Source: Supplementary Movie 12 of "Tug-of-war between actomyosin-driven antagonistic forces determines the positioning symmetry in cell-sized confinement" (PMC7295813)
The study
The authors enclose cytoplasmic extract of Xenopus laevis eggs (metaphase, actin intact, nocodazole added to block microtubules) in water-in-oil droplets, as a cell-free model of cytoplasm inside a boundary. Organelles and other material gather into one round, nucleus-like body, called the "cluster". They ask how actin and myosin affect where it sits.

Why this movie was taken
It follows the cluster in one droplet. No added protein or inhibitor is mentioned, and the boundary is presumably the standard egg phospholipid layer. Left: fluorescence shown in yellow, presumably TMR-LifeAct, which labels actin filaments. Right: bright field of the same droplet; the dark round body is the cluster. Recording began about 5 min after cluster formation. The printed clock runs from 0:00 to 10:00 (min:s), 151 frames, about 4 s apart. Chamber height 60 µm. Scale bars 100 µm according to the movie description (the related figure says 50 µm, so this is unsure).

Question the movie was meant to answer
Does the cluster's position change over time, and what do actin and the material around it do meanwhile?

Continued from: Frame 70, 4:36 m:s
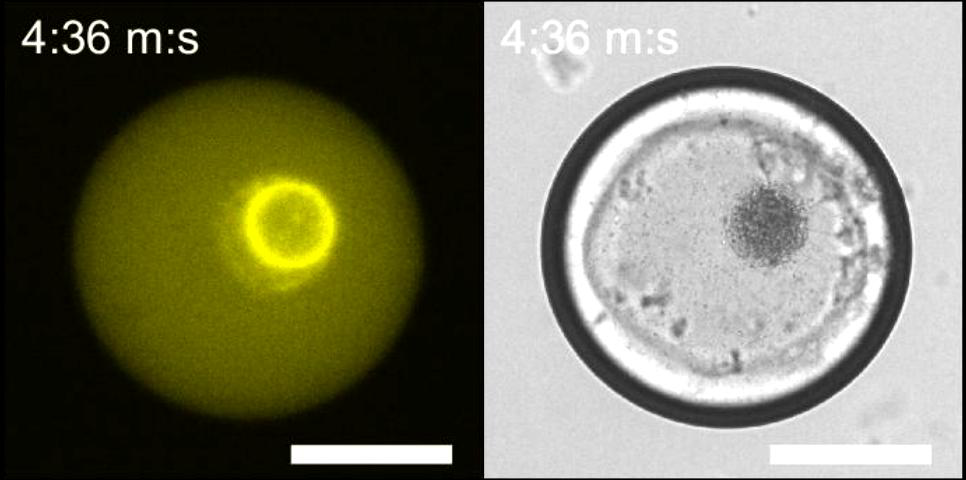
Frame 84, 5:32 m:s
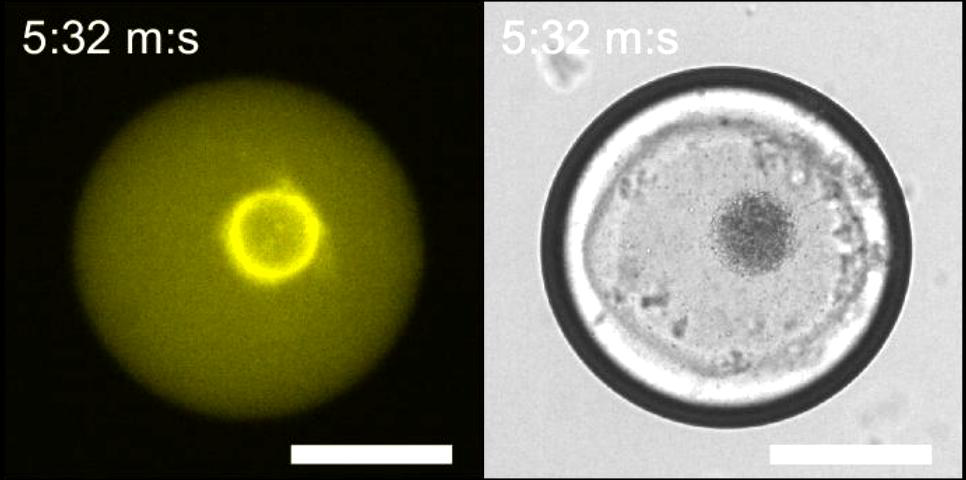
The cluster completes its third outward excursion and is well into a fourth inward run. It turns around 4:44–4:56 at about 0.31 of the droplet radius, again some 90 s after the previous outer turn and at nearly the same place, then returns to about 0.16 at roughly 0.4 µm/s (half that if the bar is 50 µm). Such regularity suggests a self-renewing actomyosin cycle; in other egg-extract droplets, actin waves start at the boundary and travel toward the centre at regular intervals (PMC13639344).

The inner actin crescent has condensed to a tight fringe by 4:56, as the outward drive ends. By then actin is already rising between the cluster and the nearer boundary; it concentrates next to the shell by 5:04–5:08 and gathers into a spur on the cluster's top by 5:24 and a weak lower-flank patch by 5:32. The next wave has probably formed near the boundary and contracts behind the cluster. Haze and inward motion begin within a few seconds of each other, consistent with the wave triggering the turn but not proving it.

Fine strands still reach toward the boundary but do not stop the cluster, so any pull there must have weakened or be outweighed.

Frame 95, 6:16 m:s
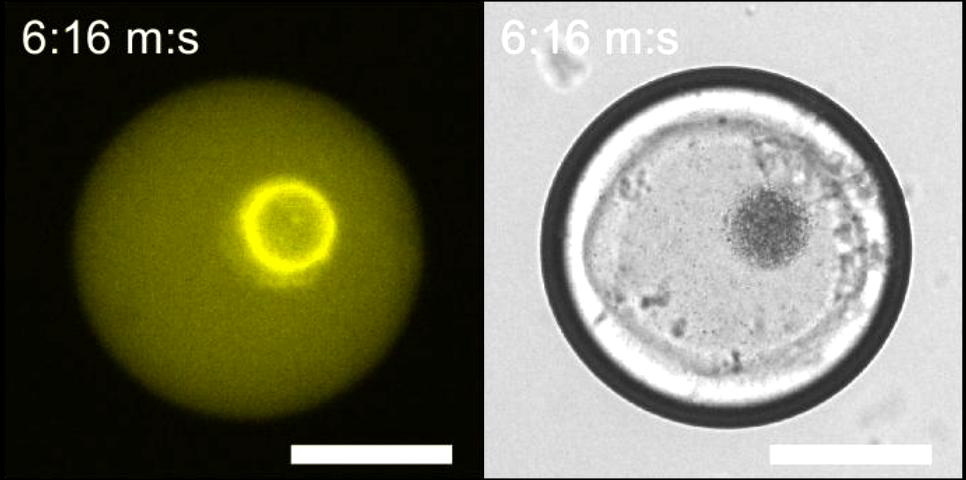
The cluster ends its fourth inward run and turns outward for the fourth time. It slows to a pause at 5:48–5:52, about 0.1 of the droplet radius off-centre and slightly deeper than before, then leaves at up to about 1.2 µm/s (half that if the bar is 50 µm). It is slowing by 6:16, at about 0.27. Outward onsets remain roughly 95 s apart, so the cycle shows no sign of damping.

The actin network reorganises first: the spur on top spreads into a streak over the inner flank by 5:48, and a faint arc appears well below the shell at 5:52. Both then close on the shell, the arc moving more than twice as far as the shell's lower edge, so inward contraction again explains it better than a wake.

Yet straight strands join the cluster to boundary material at the inner turn, one to the upper deposit and at least one to the side. They remain straight while shortening through the outward run, and the path runs roughly along one of them. They therefore look like bridges under tension rather than slack threads, so they probably add an outward pull. In similar droplets, actomyosin bridges are thought to pull the cluster to the boundary while waves drive it centrally (PMC13639344).

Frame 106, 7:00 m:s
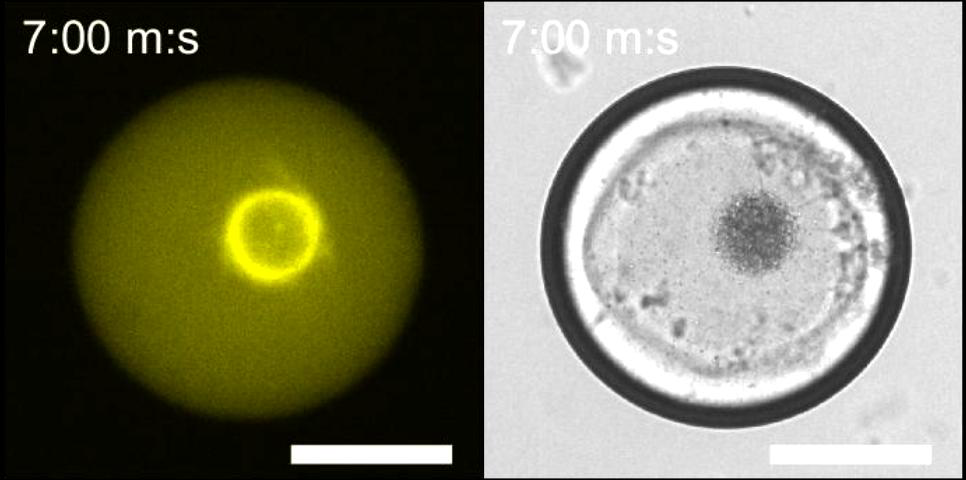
The cluster completes its fourth outward excursion and is well into a fifth inward run, but it turns short of its earlier outer limit. It drifts out to only about 0.27 of the droplet radius by 6:24, against 0.31–0.33 before, then moves inward to about 0.16 at roughly 0.35 µm/s (half that if the bar is 50 µm). The turn still comes about 90–95 s after the last, so timing holds. With the deeper inner turn as well, the swing has shifted slightly centrally and narrowed, so my remark about no damping was too strong.

The inner-side actin again compacts from a loose crescent to a tight fringe by 6:32. The next boundary-side wave is already visible as faint haze by 6:28, just as the cluster starts back, and closes on the shell by 6:40. That haze becomes a spur by 6:44, then a wisp above the shell and a streak below it. New network probably assembles there and contracts, pushing inward. Weaker trailing contraction or weakening boundary pull could explain the shorter excursion; fine strands still span the widening gap.

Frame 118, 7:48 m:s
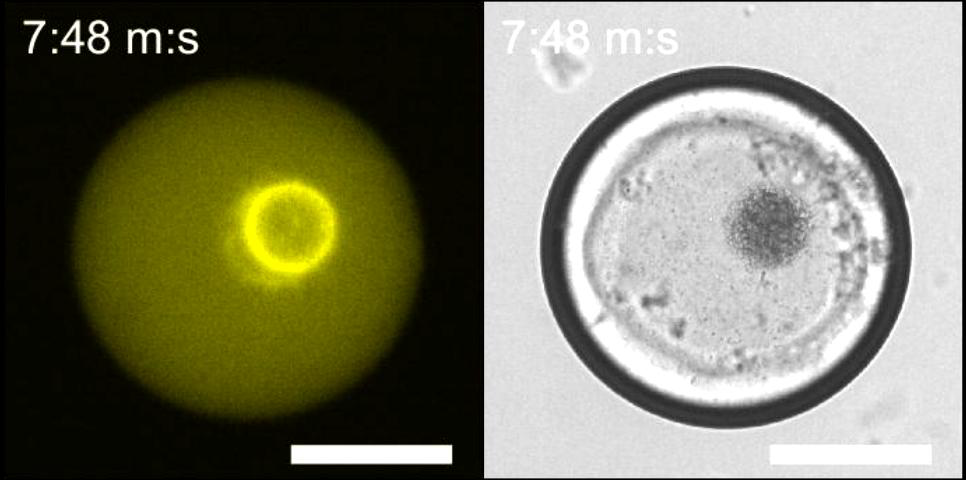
The cluster ends its fifth inward run and turns outward for the fifth time, so last cycle's shorter excursion did not mark the oscillation dying out. It slows to a near-halt at 7:16–7:24, at its familiar inner offset of 0.12 of the droplet radius, then leaves at about 1 µm/s (half that if the bar is 50 µm). By 7:48 it has reached 0.27 and is slowing. This onset again comes about 90–95 s after the last.

The actin spur on top compacts as inward drive fades. Faint network is barely detectable off the inner flank and below the shell at 7:24, clearer by 7:32, then joins into a crescent that closes on the moving shell. Granules beneath the cluster rise toward it from about 7:24, faster than its lower edge retreats. This unlabelled material suggests that the network is really contracting and carrying trapped particles inward, rather than just assembling progressively nearer the shell. The contraction could push the cluster outward, but strands to the upper boundary keep pulling possible.

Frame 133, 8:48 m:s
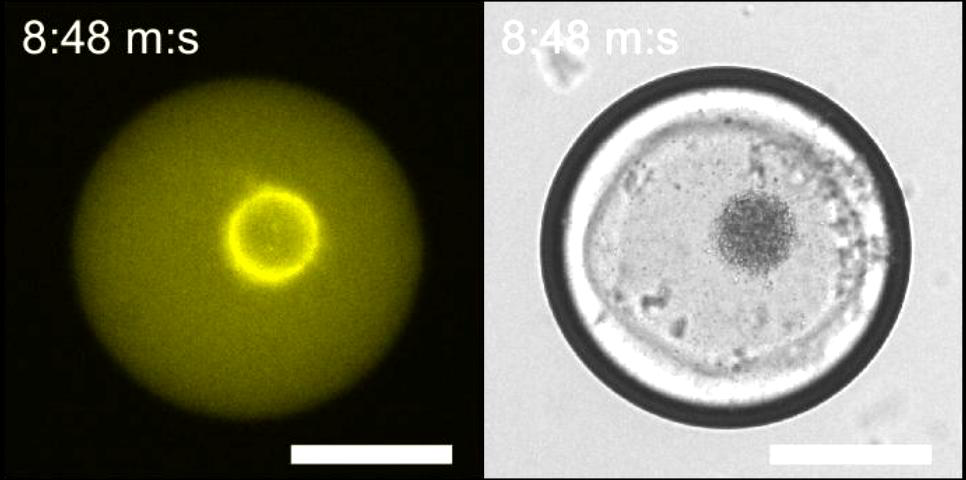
The cluster ends its fifth outward excursion and is well into a sixth inward run, but it answers the next actin wave only weakly at first. It turns around 7:52–8:00, again about 90 s after the last outer turn, reaching only about 0.28 of the droplet radius, a second short excursion. It then shifts sideways along the boundary material and creeps, at only about 0.15 µm/s between 8:12 and 8:28, before speeding up to about 0.5 µm/s in the last 8 s (half those if the bar is 50 µm). Its offset ends near 0.17.

The boundary-side wave still comes on schedule: faint actin is present near the boundary by 7:44–7:48 and reaches the shell by about 8:04–8:08. So the delay lies in the cluster's response, not in the wave's timing.

Two things could oppose the return. The inner actin crescent compacts into a fringe thicker than in earlier cycles and thins only gradually. And the upper boundary granules now form a thick, dark connection to the cluster's top, which may hold it by that side. Clearer fuzz gathers into a spur on top by 8:40, before the fastest motion, so later contraction may finally overcome this resistance.

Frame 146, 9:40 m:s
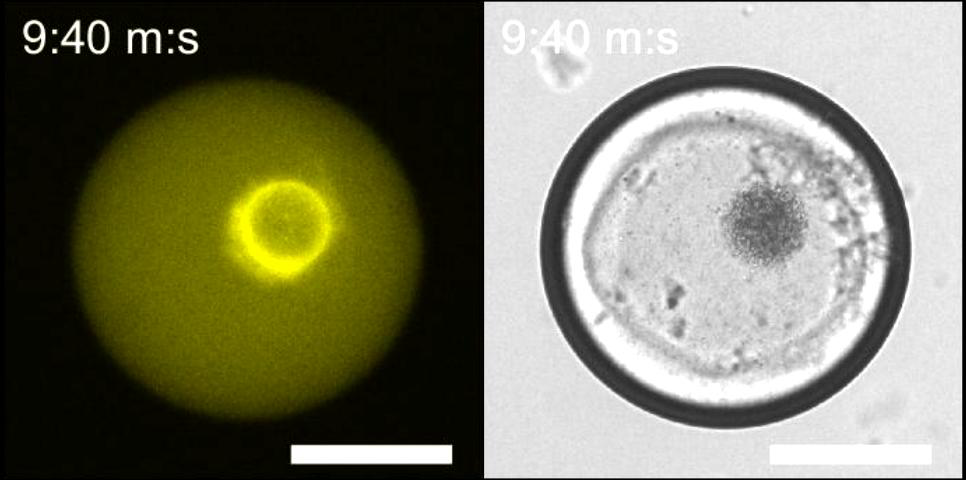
The cluster ends its sixth inward run, swings outward for the sixth time and stalls early, so the rhythm holds while its range narrows. It hovers near 0.13 of the droplet radius at 8:56–9:04, leaves at nearly 1 µm/s (half that if the bar is 50 µm), and stays near 0.26 from 9:24, a third short excursion.

Contraction seems to start far from the cluster: a coarse aggregate on the opposite side, which had not shifted in earlier cycles, is swept about 19 µm inward (half that if 50) between 8:52 and 9:08, then springs back about 7 µm by 9:24. The cluster is nearly still when the aggregate starts, and the far-side actin wave crosses the aggregate's zone at about 9:00. The wave probably tore it loose and carried it, and the recoil suggests an elastic network still attached to it.

Wisps standing clear of the inner flank and underside then join and tighten into a fringe by 9:40, consistent with pushing from behind, but a thick strand to the upper boundary material keeps pulling possible.

The next boundary-side wave is already forming at about 9:16 and reaches the shell by 9:36–9:40, while the cluster stays put, so here it cannot be a consequence of inward motion.

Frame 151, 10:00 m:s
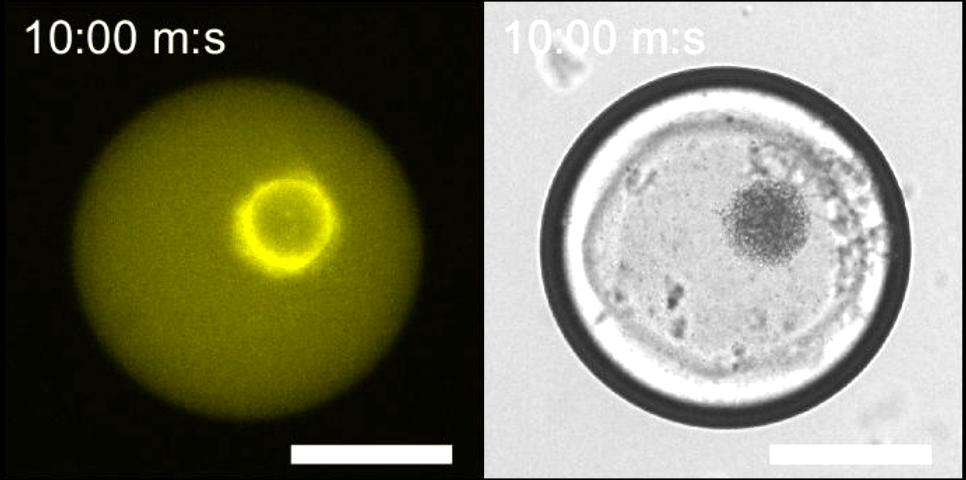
The cluster stays at the outer end of its sixth excursion and creeps a little farther outward, its offset growing from about 0.26 to 0.28 of the droplet radius (roughly 2 µm in 20 s, half that if the bar is 50 µm). So my 9:40 stall was not quite the limit. No inward return is visible by 10:00, nearly a minute after departure, whereas earlier returns came within about 30–45 s.

The cluster's response has slipped, but the actin wave has not. The boundary-side wave, on the usual schedule of about 90 s, has reached the shell by 9:40, gathers into a low spur on the upper flank and then fades a little. The cluster meanwhile drifts toward that side, chiefly toward the upper boundary material, so the actin is not a wake of inward motion. An inward-moving wave is therefore not always enough to drive a return. The inner fringe remains thick and may oppose it, and the boundary material touching the cluster's top may be holding or pulling it outward.

Over ten minutes the cluster oscillates without centring. Waves arriving first on its nearer and then on its inner side fit the inward runs well; the outward runs probably combine pushing from behind with pulling by boundary bridges.

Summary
In this metaphase egg extract, microtubules are blocked, so actomyosin is the likely motor. The cluster never settled. It began off-centre, at about 0.3 of the droplet radius, and made six inward runs and six outward excursions along much the same path. Inner turns came near 0.11–0.14 (about 1:04, 2:40, 4:14, 5:48, 7:22, 9:00). Outer turns were at 0.31–0.34 until about 4:50, then fell to 0.27–0.30. The period was about 90–97 s until the last excursion, which had not returned by 10:00. Outward motion was roughly twice as fast as inward.

LifeAct, the presumed actin label, shows a faint actin wave travelling inward from the boundary once per cycle. Boundary-side waves recur about every 90 s (near 0:10, 1:44, 3:16, 4:44, 6:16, 7:48, 9:16) and reach the nearer side of the off-centre cluster first, as it turns inward. The wave then passes the flanks and closes on the inner side last, as the cluster moves outward.

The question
The movie clearly answers the descriptive question: position oscillates (1:40 outer, 2:44 inner, 6:16 and 10:00 outer again) without centring, in step with actin waves.

It only partly answers what drives the motion. Boundary-side actin rises with or slightly before the inward turns, so it is not a wake, and waves probably drive the inward runs. For outward runs, actin converging behind the cluster could push, while straight strands to the boundary material, visible in bright field and shortening without bending (1:08–1:24, 5:52–6:20), probably pull. Work on similar droplets describes this tug-of-war: centripetal waves carry the cluster inward and actomyosin bridges pull it to the boundary (PMC13639344). Here the strands show no detectable LifeAct signal, and nothing was inhibited or cut.

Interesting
The waves keep time when the cluster does not. At 8:00–8:30 and 9:40–10:00 the boundary wave reached the shell on schedule, yet the cluster barely returned, while a thick connection or touching material linked its top to the upper boundary and its inner actin fringe was thicker than before. Fairly confident of the timing, less of the cause. Test: sever that connection by laser and watch for recoil or a prompt return.

The cluster enlarges by about 10% in width over ten minutes, in both the dark body and the shell's inner edge. It captures boundary material (a clump joins it at 0:32–0:48), which could increase drag. Moderately sure, since focus could contribute. Test: track volume by confocal imaging with labelled membranes.

A distant aggregate was swept about 19 µm inward (half that if the bar is 50 µm) at 8:52–9:08 as the far-side wave passed, then sprang partly back. Confident of the motion, less of its cause. Test: map flow with tracer beads, with and without myosin inhibition.

The oscillation stays on the side richest in ungathered material, which may supply anchors for bridges. Test: compare droplets with different boundary chemistry, and clear the extract of coarse material.

